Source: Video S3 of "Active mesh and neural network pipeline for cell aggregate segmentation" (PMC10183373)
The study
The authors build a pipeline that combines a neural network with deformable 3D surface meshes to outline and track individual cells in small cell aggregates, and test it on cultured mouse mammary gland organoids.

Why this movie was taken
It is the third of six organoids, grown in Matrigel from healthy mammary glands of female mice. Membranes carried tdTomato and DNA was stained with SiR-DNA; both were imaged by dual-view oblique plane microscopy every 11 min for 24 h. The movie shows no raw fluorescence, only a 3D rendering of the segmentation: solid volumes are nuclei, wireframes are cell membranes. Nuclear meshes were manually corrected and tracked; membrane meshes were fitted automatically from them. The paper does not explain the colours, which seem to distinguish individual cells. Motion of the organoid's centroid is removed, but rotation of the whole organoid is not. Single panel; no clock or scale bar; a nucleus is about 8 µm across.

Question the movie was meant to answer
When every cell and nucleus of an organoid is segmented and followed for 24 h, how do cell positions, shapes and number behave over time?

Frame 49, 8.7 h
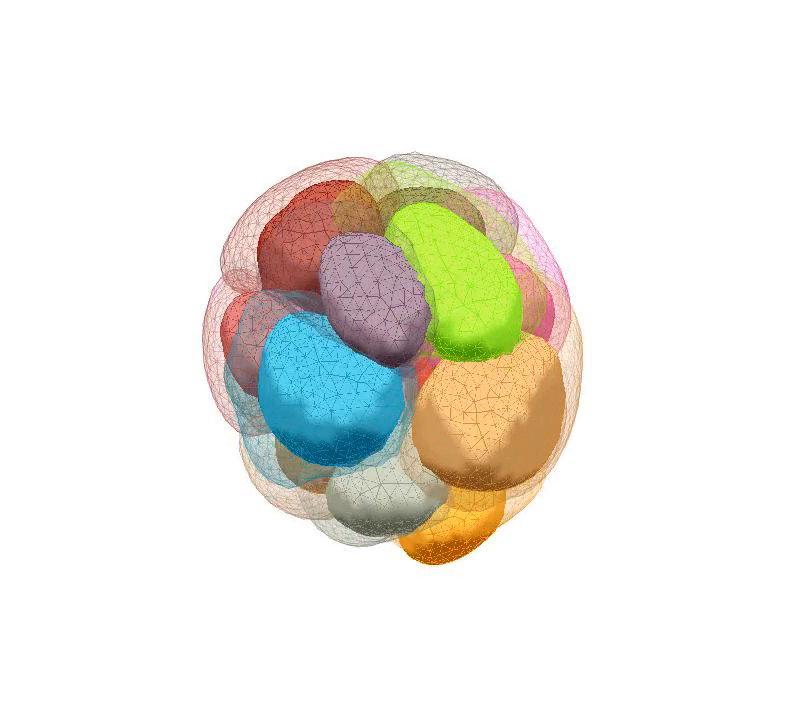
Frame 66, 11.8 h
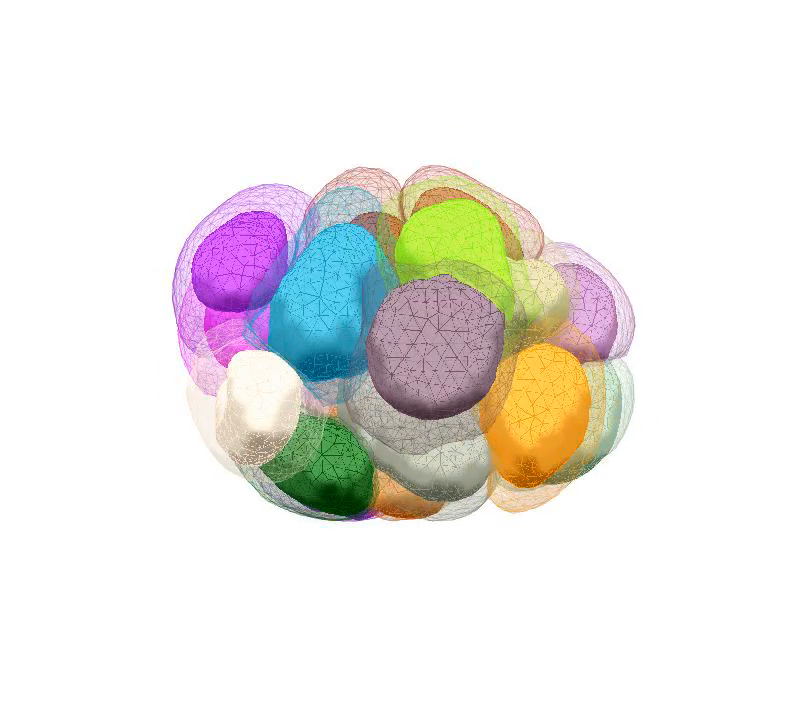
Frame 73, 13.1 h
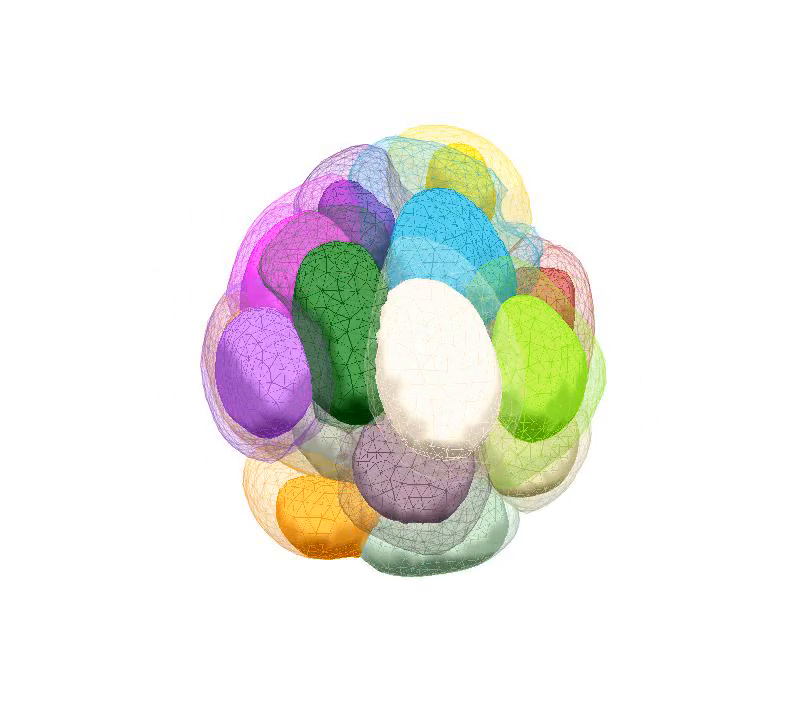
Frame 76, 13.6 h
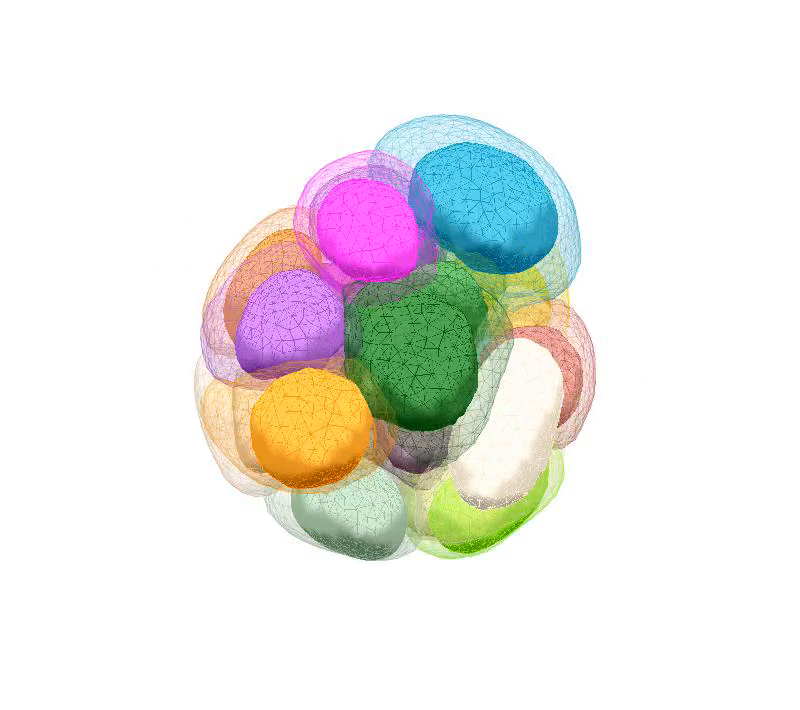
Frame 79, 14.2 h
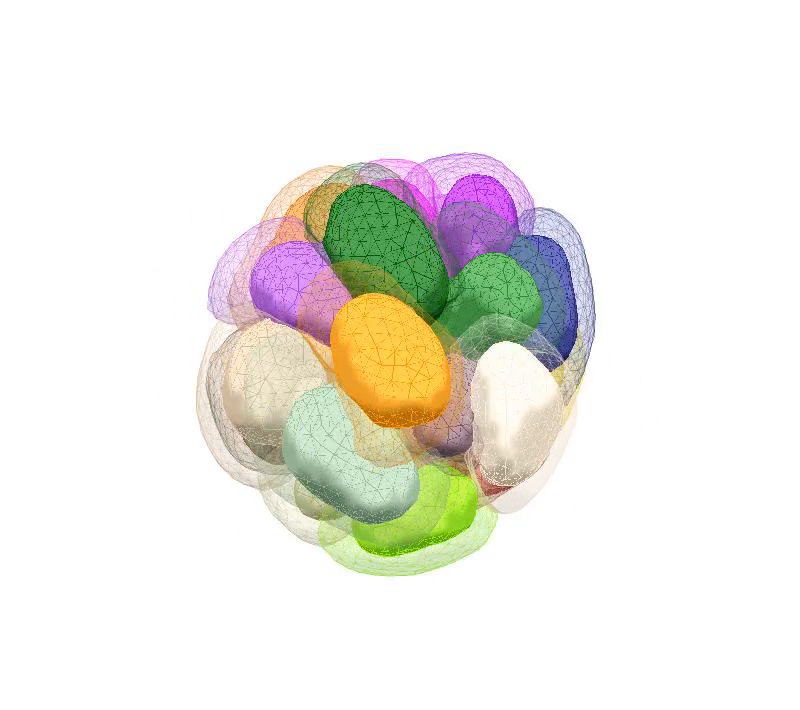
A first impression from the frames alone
Net rotation nearly stalls during the division window, then restarts fast and clockwise. Seen: the lime-tracked daughter stays at or near the top from 8.7 to 11.8 h, and the mauve- and cyan-tracked cells make only limited net moves. The amber-tracked cell still climbs from the lower edge to the right flank, so local sliding continues. From 11.8 to 14.2 h the lime-tracked cell passes from the top, down the right side, to the bottom. The stall overlaps the divisions inferred at about 8.5, 9.8 and 11.5-11.6 h. Known: in other epithelia, rounding cells weaken matrix adhesion and change cortical tension. Inference: several mitotic cells could remove or misalign traction, and rotation could restart in a newly chosen direction after daughters re-adhere. The notes describe the fast restart but not the preceding stall. One episode in one organoid, and an axis passing near the lime-tracked cell could mimic a stall.

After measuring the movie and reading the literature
Mammary organoid turns little, then spins faster
One small mouse mammary organoid makes little net turn for about three hours around a run of cell divisions and then spins faster, but it also turned slowly before any cell had divided, and two organoids that never divide slow down as well.

The cause could not be tested: there is no cell-cycle block in this study, and only renderings, not 3D positions, were available. I fitted the rotation that best carries the visible coloured nuclei from frame to frame; the fit recovers known synthetic rotations almost exactly.

Part of the observation holds. Between 8.7 and 11.8 h this one organoid makes a net turn of only 30 degrees, and then 128 degrees by 14.2 h. The authors' rotation-following movie, seen from about 100 degrees away, gives 34 and then 74 degrees, so this is not an illusion of an axis near the lime cell. Step by step, the organoid keeps moving at typical speed but back and forth until about 10.2 h, and is slow only from then to 11.8 h (6.6 degrees per frame, against 11.9 before and 12.6 after). The restart is partly clockwise and partly a turn to the right, with extra rearrangement of cells.

It is not a distinct stall that begins with divisions. Net turn had been falling since the start (97, 54 and 40 degrees in successive 3-hour windows), and the lowest smoothed speed occurs equally at 5.6 h, before any division, and at 11.3 h. That earlier phase was not checked in the second view.

The link to mitosis is not supported. Of 13 slow episodes in five organoids, 6 have no division within 0.75 h, including episodes in both organoids that never divide. No significant link appears in any of three dividing organoids, and the next three divisions here occur during fast rotation. Evidence on the other side is real: 7 of 11 slow episodes in dividing organoids do lie near a division, Movie 5 is suggestive (p=0.06), speed is lower in the hour before divisions in two of three, and four divisions with visibly swollen cells close the slow phase. The tests are weak, so divisions may contribute; they are not needed.

The paper draws the navy, lime and mauve tracks (Fig 5C) and cell counts (Fig 7B) but, in the passages read, does not follow rotation over time. Random reorientation of rotating spheroids is published (PMC10039078), and division is already linked to rotation switching in confined collectives and simulation. I rate this as a real but ordinary fluctuation. The one lead, shorter axis persistence in three dividing than in two non-dividing organoids, needs 3D tracks and more organoids.

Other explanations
(a) Several simultaneous mitoses lower or misalign traction, then the organoid restarts (about 25%). For: four divisions at about 11.2-11.7 h (16 to 20 cells) sit at the end of the slow phase; cells bulge (tan cell swells at frames 63-64, replaced at frame 65 by two new colours; outline distorted); M5 is slow at 7.1-9.8 h with 7 divisions; M5 and M3 are slower in the hour before divisions. Against: 6 of 13 slow episodes without divisions, fast rotation through the next three divisions, 0 of 3 significant links. Traction and adhesion were never imaged.
(b) View-axis illusion about the lime cell (about 3%): second camera also gives small net rotation.
(c) Segmentation, tracking or fit artefact (about 4%): nuclei were hand-corrected and motion is smooth to the eye; colour swaps at divisions inflate fit cost at single frames such as 45. The sphere model is poorest when the organoid bulges.
(d) A bulging, non-spherical organoid is hindered by the gel (about 3%, untested).

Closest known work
Nearest opened: PMC10039078 (by keyword; Nat Commun 2023): rotating spheroids whose axis is "commonly stable, but undergoes random reorientations". Same: fluctuating 3D rotation. Differs: passages read do not tie it to divisions.
PMC4686989 (opened): simulation in which synchronous divisions reverse coherent rotation; model in annular confinement.
PMC9943890 (opened): T84 colonies; cites Siedlik 2017 for division switching rotation direction and mitomycin-C impairing rotation and switching.
PMC5474845 (Siedlik 2017; could not be opened; known only by title and that citation): the reader's idea in bounded collectives.
PMC7903752 (opened): pancreas and cholangiocarcinoma organoids rotate with heterogeneous speed.
Left as new: only the description of one pause and restart in one mammary organoid, with no demonstrated link to division.

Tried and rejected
Raw frame difference as a speed proxy: uninformative. Frame-by-frame steps of the main-to-mmc9 registration: too noisy, jumps at frames 7, 28, 33, 79, 89 and 90. mmc9 as a rotation-free control: it is not, residual fitted motion stays about 6 deg/frame. Speed within 1 h either side of divisions: M3 10.0 near vs 11.2 far, M2 8.5 vs 7.9, M5 7.1 vs 8.5; two lower, one higher. My first draft called the reader's start time wrong; rechecking a check, net rotation is low in both views from about 9 h, and only the step speed falls later, so that was corrected.

